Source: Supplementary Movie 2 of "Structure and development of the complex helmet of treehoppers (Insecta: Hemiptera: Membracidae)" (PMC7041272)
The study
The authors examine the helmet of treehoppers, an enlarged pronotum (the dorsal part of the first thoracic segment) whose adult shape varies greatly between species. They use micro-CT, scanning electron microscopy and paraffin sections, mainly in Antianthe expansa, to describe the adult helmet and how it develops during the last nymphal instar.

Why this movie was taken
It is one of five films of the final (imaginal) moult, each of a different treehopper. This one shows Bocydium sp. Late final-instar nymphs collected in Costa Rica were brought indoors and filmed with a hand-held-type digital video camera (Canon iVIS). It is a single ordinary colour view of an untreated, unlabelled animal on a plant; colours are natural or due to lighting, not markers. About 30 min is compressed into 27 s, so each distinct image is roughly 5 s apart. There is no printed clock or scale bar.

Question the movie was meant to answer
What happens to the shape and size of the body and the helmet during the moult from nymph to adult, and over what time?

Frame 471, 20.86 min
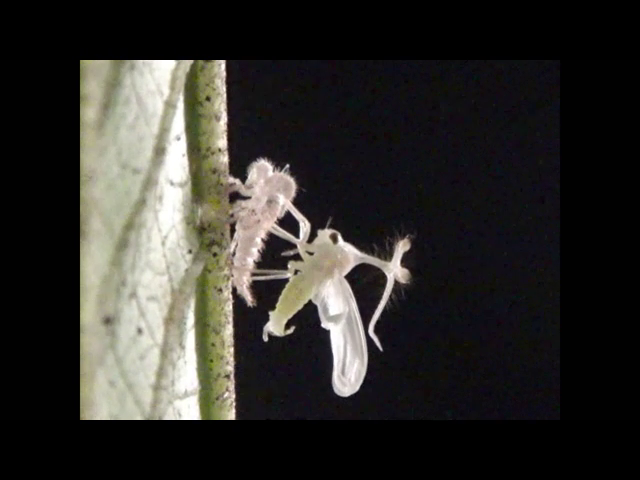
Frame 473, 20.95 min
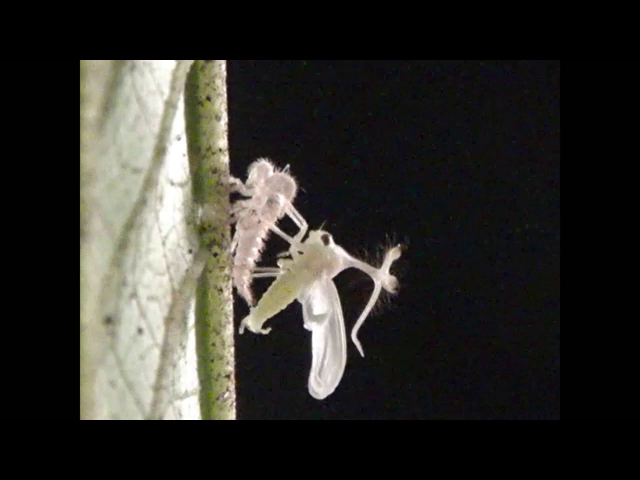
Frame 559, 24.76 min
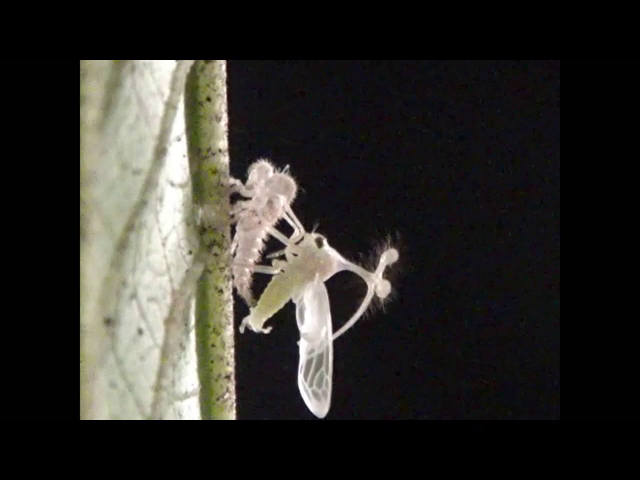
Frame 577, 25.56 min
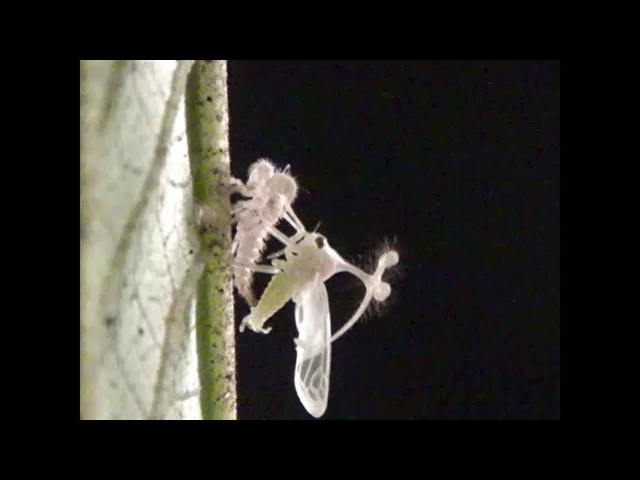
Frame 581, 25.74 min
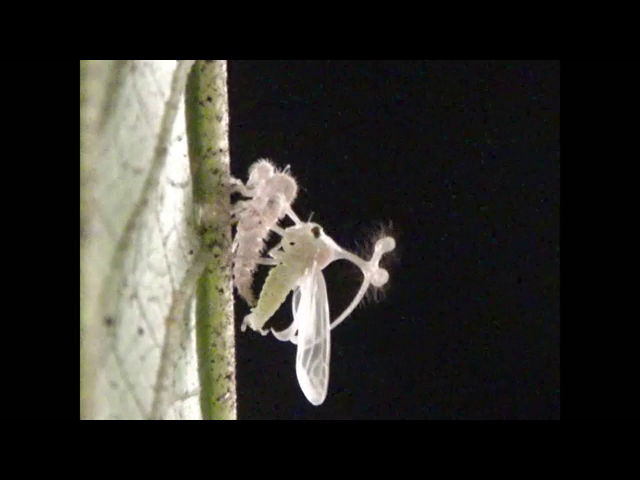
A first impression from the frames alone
Helmet globes stay collapsed for about 20 min and fill only as wing lengthening ends. Frames: the lobes are out by about 3.4-3.8 min yet remain small and collapsed through the whole shedding. They become knob-like by about 20.9 min, distinct spheres by 24.8 min, and widen slightly until about 26 min, whereas the forewing stalls at about 22.9 min. Inference: globe expansion is delayed relative to wing and spine although haemolymph is presumably shared. Narrow necks, stiffer or more tightly folded cuticle, or a late pressure rise could cause this. A final sphere also fits pressure acting on a closed, compliant shell.

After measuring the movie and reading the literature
One helmet globe fills after the wings lengthen
In one moulting Bocydium treehopper, one of two measured helmet globes did most of its swelling after the wing reached full length while the other swelled alongside the wing and finished about three minutes later; in four other filmed species, one animal each, the helmet also appears by eye to finish after the wings.

What is missing comes first: no pressure, fluid flow or neck anatomy was recorded, there is one Bocydium, and the four comparison films were judged by eye. Cause is therefore untested.

A treehopper leaves its last nymphal skin with its adult helmet already formed but folded. In Bocydium the helmet is a stalk bearing hairy globes and a backward spine. The first reader proposed that the globes stay collapsed for 20 minutes and fill only as wing lengthening ends.

That fits 1 of the 2 globes measured. The upper globe was about 10 px wide at 11-16 min, about 13 px and flat from 19 to 22 min, then swelled to about 17 px by 26 min. The fitted start of this swelling is 21.9 min, beside a forewing plateau at 22.1 min. Even here about a third of the total widening came before, partly during changes of pose. The lower globe grew steadily from 19 min, while the wing went from 76% to full length, and stopped near 25 min. What holds for both is that they finish about 3-4 min after the wing.

Stalk width, measured in the same way, did not grow, and the upper start moved only between 21.6 and 22.3 min with threshold, so zoom, focus and hairs are poor explanations. The wing tip nearly touches the picture edge, but stays visible and its length holds after the animal lifts it. Turning of the helmet may still distort the lower globe.

The other films show that a late finish is not peculiar to globes. In Cladonota most of the helmet expands after the wings are long, outward from the base, with the end bulb opening late and the rear process last. Poppea, Umbonia and Antianthe also finish the helmet after the wings: 4 of 4. This is an order of finishing, not of starting, since Bocydium's stalk and spine are out before its wings lengthen.

The best reading is pressure-driven unfolding in which outer helmet parts complete last. Fluid freed by the wings (cicada wings fill and then lose fluid), stiffer or tighter folds at constant pressure (fly wings open at a plateau), or a late pressure rise remain open. Two schedules on one hub favour some local difference.

The source paper proposes haemolymph pumping and its Fig 4 shows long wings before a full helmet in Antianthe; I found no statement on order or on Bocydium globes. Beetle horns are known to open by pressure. Searches found no report of the timing. It is a modest new instance of known unfolding.

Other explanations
Rivals 1-3 are sub-causes, not separable here.
(1) Fluid is freed for the helmet when wing filling stops or wings drain (about 35%). For: upper-globe start coincides with wing plateau; cicada wings gain nearly 6x mass then lose it just after peak expansion (PMC10113369). Against: lower globe already growing (1 of 2 globes); no flow seen.
(2) Stiffer or more tightly folded cuticle, or narrow necks, at constant pressure (about 30%). For: distal end opens late in Cladonota too; Drosophila wings deploy at a constant pressure plateau (PMC11634967); two globes on one hub differ in time course, which needs some local difference. Against: necks not resolved.
(3) Late pressure rise (about 20%). Against: a single rise does not by itself explain two time courses; no measurement.
(4) Helmet turning, focus, or setae lying down make globes look bigger (about 10% for the upper, about 25% for the lower). Against: stalk width and eye-hub distance do not grow; threshold shifts start by only 0.7 min; shape becomes spherical. For: pose jumps near 18.4, 20.9 and 25.6 min; lower globe lies partly over the hub; stalk narrows about 6%.
(5) Wing plateau false because the wing leaves the picture: rejected.

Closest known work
Nearest: PMC7041272 (source; opened at passages): same films, haemolymph-extension proposal, Antianthe order visible in Fig 4; left as new: measured globe and wing timing, two globes with different schedules, and the five-film order of finishing. PMC5655322 (opened at passages): folded beetle horn opens by haemolymph or air pressure, even when fixed; same mechanism class, no wing comparison seen. PMC11634967 (opened at passages): Drosophila wings deploy at a ~2.5 kPa plateau; one organ. PMC10113369 (opened at passages): cicada wings take up then lose haemolymph; no pronotal comparison found. PMC9174728 (opened at passages): membracid pronotum develops folded and expands at adult ecdysis; growth genes, not moult timing. PMC3260216 (opened at passages): pronotal morphology. PMC7806817, PMC7596553 (abstract openings only): horn folding. Stegmann 1998, cited by the source, not available to read.

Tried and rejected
First wing-tip segmentation caught the plant stem and was discarded; repeated with stem masked, where values before about 18.1 min still caught the abdomen and are not used; hence wing start is not identifiable (fit interval runs outside the data). Lower-globe start not identifiable at two of three thresholds. Wing clipping tested and rejected. Stalk narrowing of about 6% from 22.9 to 26.2 min not taken as fluid shift, since eye-hub distance also shrinks slightly, fitting rotation. Spine length not measured because its tip passes behind the wing, so the reader's comparison with the spine is not tested. Other movies scored by eye.

